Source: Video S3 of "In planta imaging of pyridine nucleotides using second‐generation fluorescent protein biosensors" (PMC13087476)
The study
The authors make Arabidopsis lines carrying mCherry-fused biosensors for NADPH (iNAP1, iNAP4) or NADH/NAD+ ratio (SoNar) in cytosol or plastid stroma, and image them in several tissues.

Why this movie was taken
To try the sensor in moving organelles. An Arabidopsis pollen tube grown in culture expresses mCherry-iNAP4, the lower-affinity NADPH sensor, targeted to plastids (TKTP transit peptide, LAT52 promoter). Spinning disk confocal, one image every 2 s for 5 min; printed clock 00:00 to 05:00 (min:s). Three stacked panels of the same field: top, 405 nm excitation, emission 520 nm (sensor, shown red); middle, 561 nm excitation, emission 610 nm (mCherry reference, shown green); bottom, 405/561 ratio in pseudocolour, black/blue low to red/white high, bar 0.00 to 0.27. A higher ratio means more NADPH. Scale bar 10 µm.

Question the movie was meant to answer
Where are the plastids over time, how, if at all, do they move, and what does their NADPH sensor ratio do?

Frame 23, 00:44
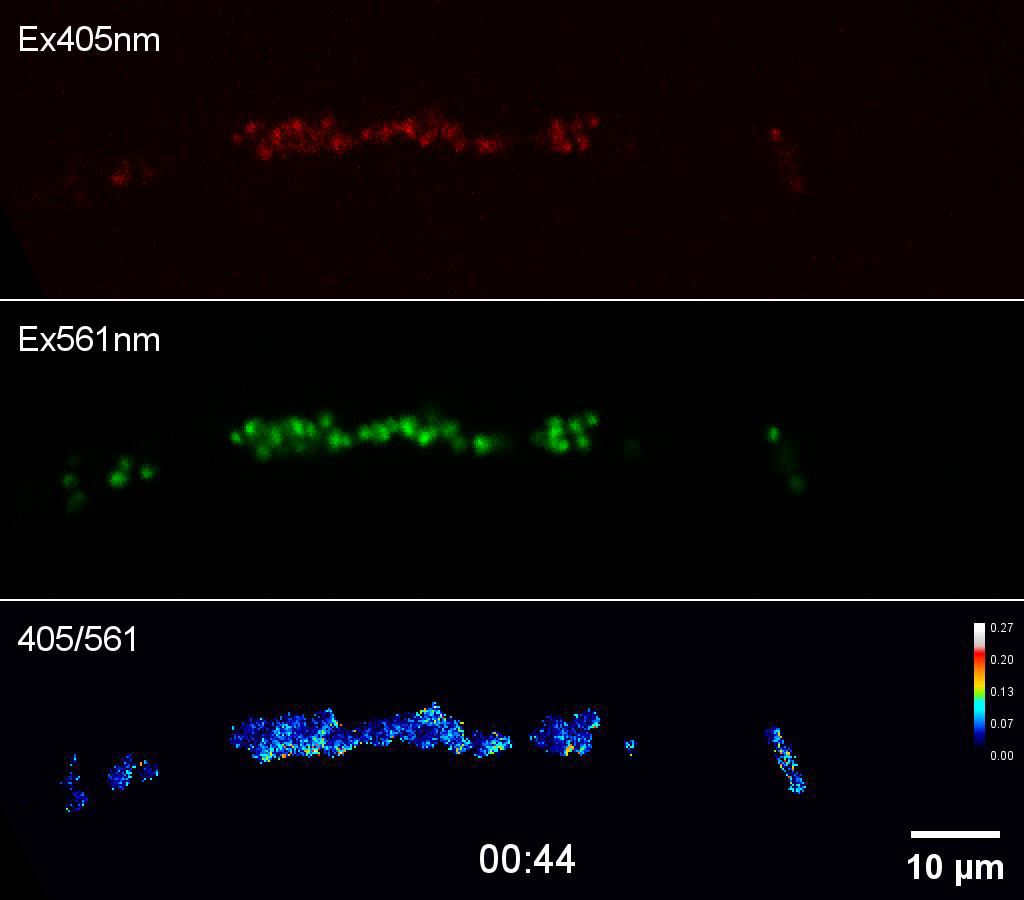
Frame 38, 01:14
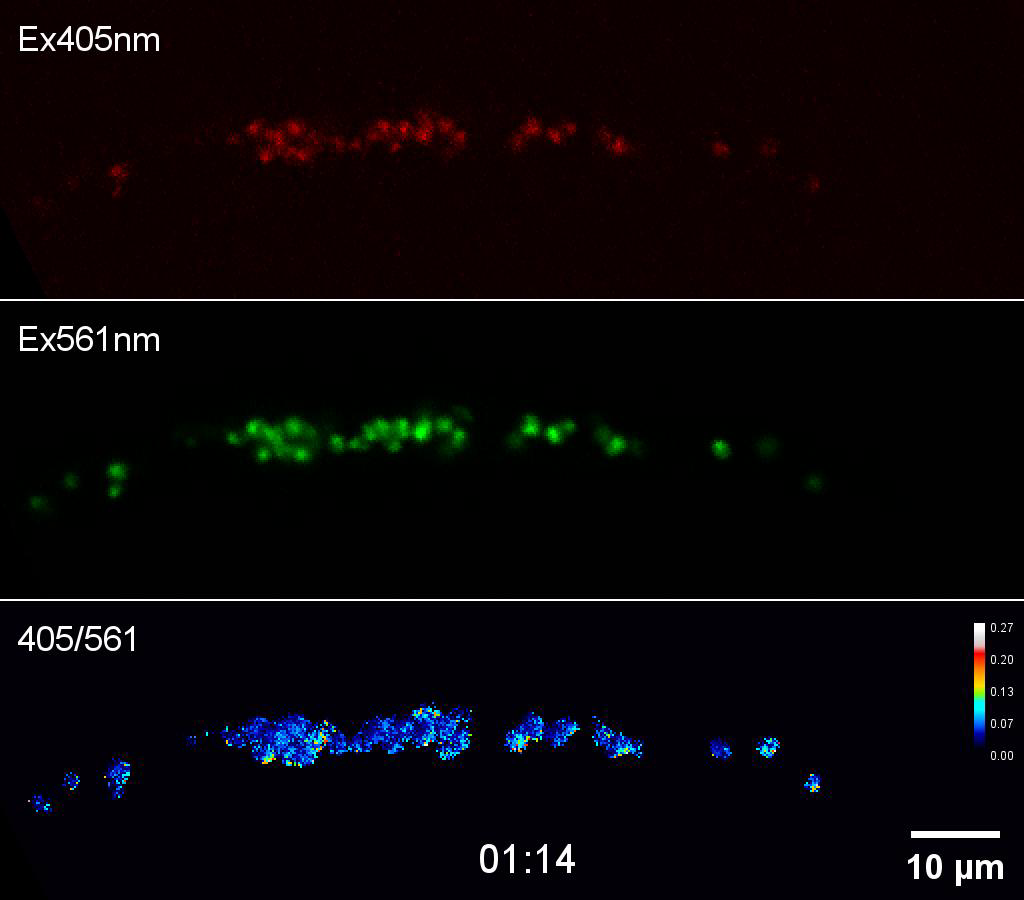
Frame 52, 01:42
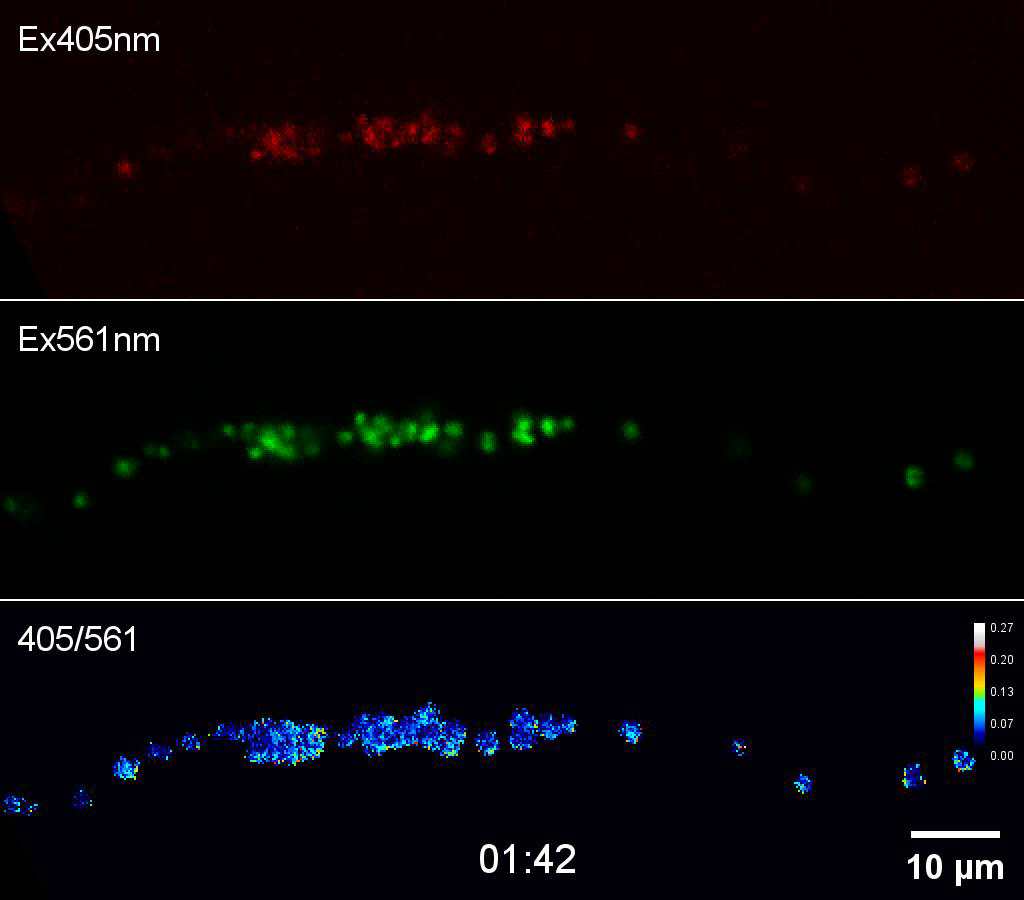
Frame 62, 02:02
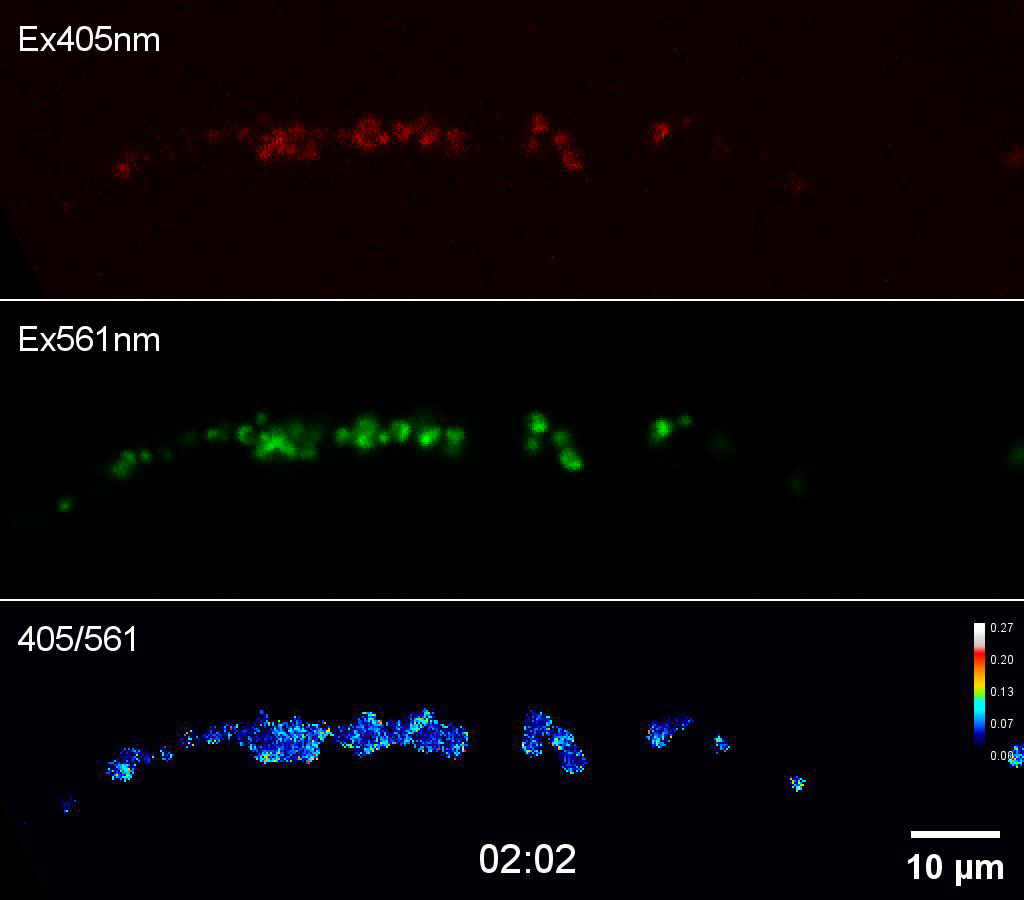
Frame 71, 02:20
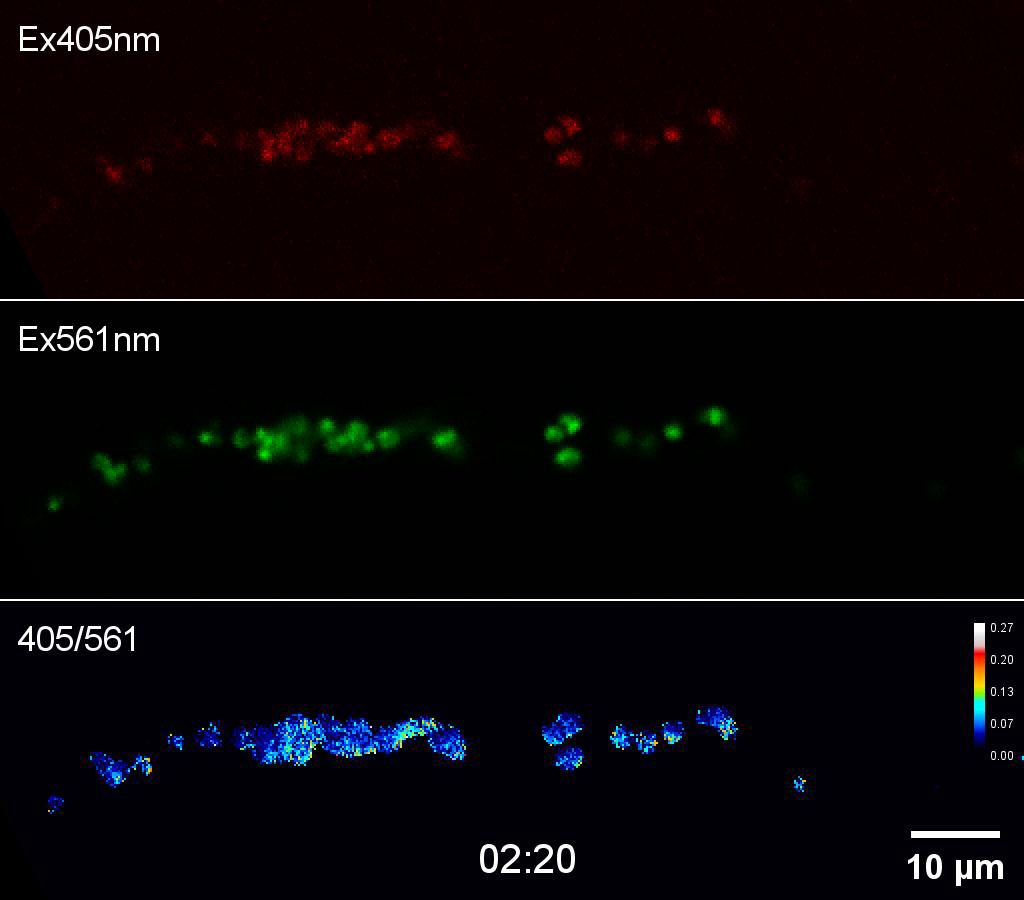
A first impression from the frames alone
A lone dim plastid seems to stay docked for about four minutes beside the busiest two-way route. Seen: a small dim plastid recurs at nearly the same place from about 00:42 to 04:42, wandering only about 2-3 µm, with short spells when it is too faint to follow. Runners at up to nearly 3 µm/s pass it, mostly several µm to the side. The notes call it stationary locally but do not report how long it stays. Inference: it may be anchored at the cortex, outside the focal plane and off the actin route, for example through ER, membrane contacts or a static actin tangle. A plastid without active motors in slow peripheral cytoplasm is another option. If real, tubes hold a docked class of plastids as well as a mobile one.

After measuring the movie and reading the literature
One plastid idles beside the moving traffic
In one pollen tube, a single faint plastid drifts in and then idles for about four and a half minutes within a few micrometres while others run past; a tight tether along the tube is unlikely, but a loose hold could not be told from slow free wandering.

What cannot be tested comes first. No z-stack, tube outline, ER or actin label, or inhibitor is available, so neither cortical docking nor any tether can be shown from this movie. The claim covers 1 plastid in 1 tube.

Most plastids here crowd into a chain or run along the tube. The first reader noticed a faint one that did neither, and tracking confirms it: from frame 15 to 151 (272 s) it stays within about 3.7 by 1.7 µm, and for the last 210 s or so within 1.5 µm of its median, the longest such stay among 259 tracks in three pollen tube movies. Shorter isolated stays of a minute or more occur in the other two movies as well.

Two details change the story. In the first half minute the plastid slid in by about 6 µm, fading as it came, so it is a plastid that became parked and not a fixed object. In frames 45-48 a brighter plastid lay over it and then left quickly; what remained was as bright as before. A swap is possible but not favoured, and no other close encounter was found.

Is it held? Its total spread is within what free diffusion at its measured rate would give (p = 0.23). Against this reading, its motion across the tube is narrower than expected (p = 0.07-0.10), and its displacement along the tube levels off between 40 and 80 s before growing again. Simulated cages show what the test can see: a tight hold along the tube would usually be detected, a loose one of 0.8 µm would usually be missed. So tight anchoring along the tube is unlikely, while a loose tether, a nearby wall and a thin cytoplasmic layer remain open. Displacements over 20 s show no separate immobile class in any of the three tubes. Its faintness goes with broader spots, which suggests defocus.

The best account is an ordinary, long pause in slow cytoplasm. Runs and diffusion-like pauses are established in leaf cells (PMC13680970), pollen lipid droplets wobble at similar speed without actomyosin, and the source reports slow plastids in root hairs. For pollen it speaks of directional travel, and Figure 5B-D shows only 18 s of images plus ratios without positions; Figure S1 was read as legend only. What is left as new is one timed example of drift followed by minutes of idling; parking spots or a docked class are not shown.

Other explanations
1) Loose tether or cage (ER contact, actin tangle, cortex): for, longest dwell of 259 tracks, narrow transverse motion, MSD plateau at 40-80 s; against, 3.7 µm range and MSD rising again to about 2.2-2.4 µm² at 160 s; low power, not excluded. About 28%. 2) Succession of plastids: for, a swap could hide in frames 45-48; against, matching brightness before and after, and no other close body; even with a swap, frames 49-151 are one body for about 204 s. About 8%. 3) Fixed autofluorescent object or camera artefact: against, it moves in about 6 µm, changes focus, and every pair of successive frames differs. About 1%. 4) Pushed by passers: step 0.19 against 0.16 µm with or without a neighbour within 4 µm, p = 0.26, only 7 events: effectively untested.

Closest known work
Nearest: PMC13680970 (opened, passages): in tobacco leaf cells organelles alternate linear runs and wiggling pauses treated as random diffusion; anchoring to microtubules lengthens pauses. Same behaviour; differs in organelle, cell, and by experimental anchoring. PMC13087476 (source, opened, passages): slow beside fast plastids in root hairs; differs in cell, no dwell time. PMC10346980 (opened, passages): lipid droplets in Arabidopsis pollen tubes only wobble under actin or myosin inhibition (0.09-0.14 µm/s); similar speed, drug-induced, other organelle. PMC10726010 (opened, passages): ER contacts proposed to explain low displacement of large chloroplasts; not pollen. PMC9763403 (opened, passages): same sensors in pollen tubes; none of the motility terms searched first matched. PMC3953408 (opened): no match for pausing terms. Ten searches (30-32 and no further) surfaced no plastid dwell times in pollen tubes. Left as new: one timed example of drift followed by a stay of minutes.

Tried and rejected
Distinct docked class: no separate hump in 20-s displacements in 3 of 3 movies (a rare class could be missed, and the tracker may swap identities in dense chains). Drift of the whole tube: positions correlate weakly with the plastid near x 890 (r = 0.25) but 5-frame steps do not (r = -0.20); near x 955 positions r = 0.66 and steps r = 0.16, 27 points, from a track that probably changes plastid, so shared slow drift is not fully excluded. Slow means dim: peak correlates with displacement +0.32, +0.26, +0.13 with overlapping samples; faint fast bodies may also be missed. Automatic list of fast passers returned none, so passing rests on kymograph and frames. Neighbour and second parked-plastid tracking script failed. Sensor ratio: display-scaled 0.80 rising to about 0.93-1.03, uncalibrated and confounded by defocus and compression, so no NADPH claim. Not runnable here: z-position, tube-wall outline, ER or actin label, inhibitor, photoactivation.

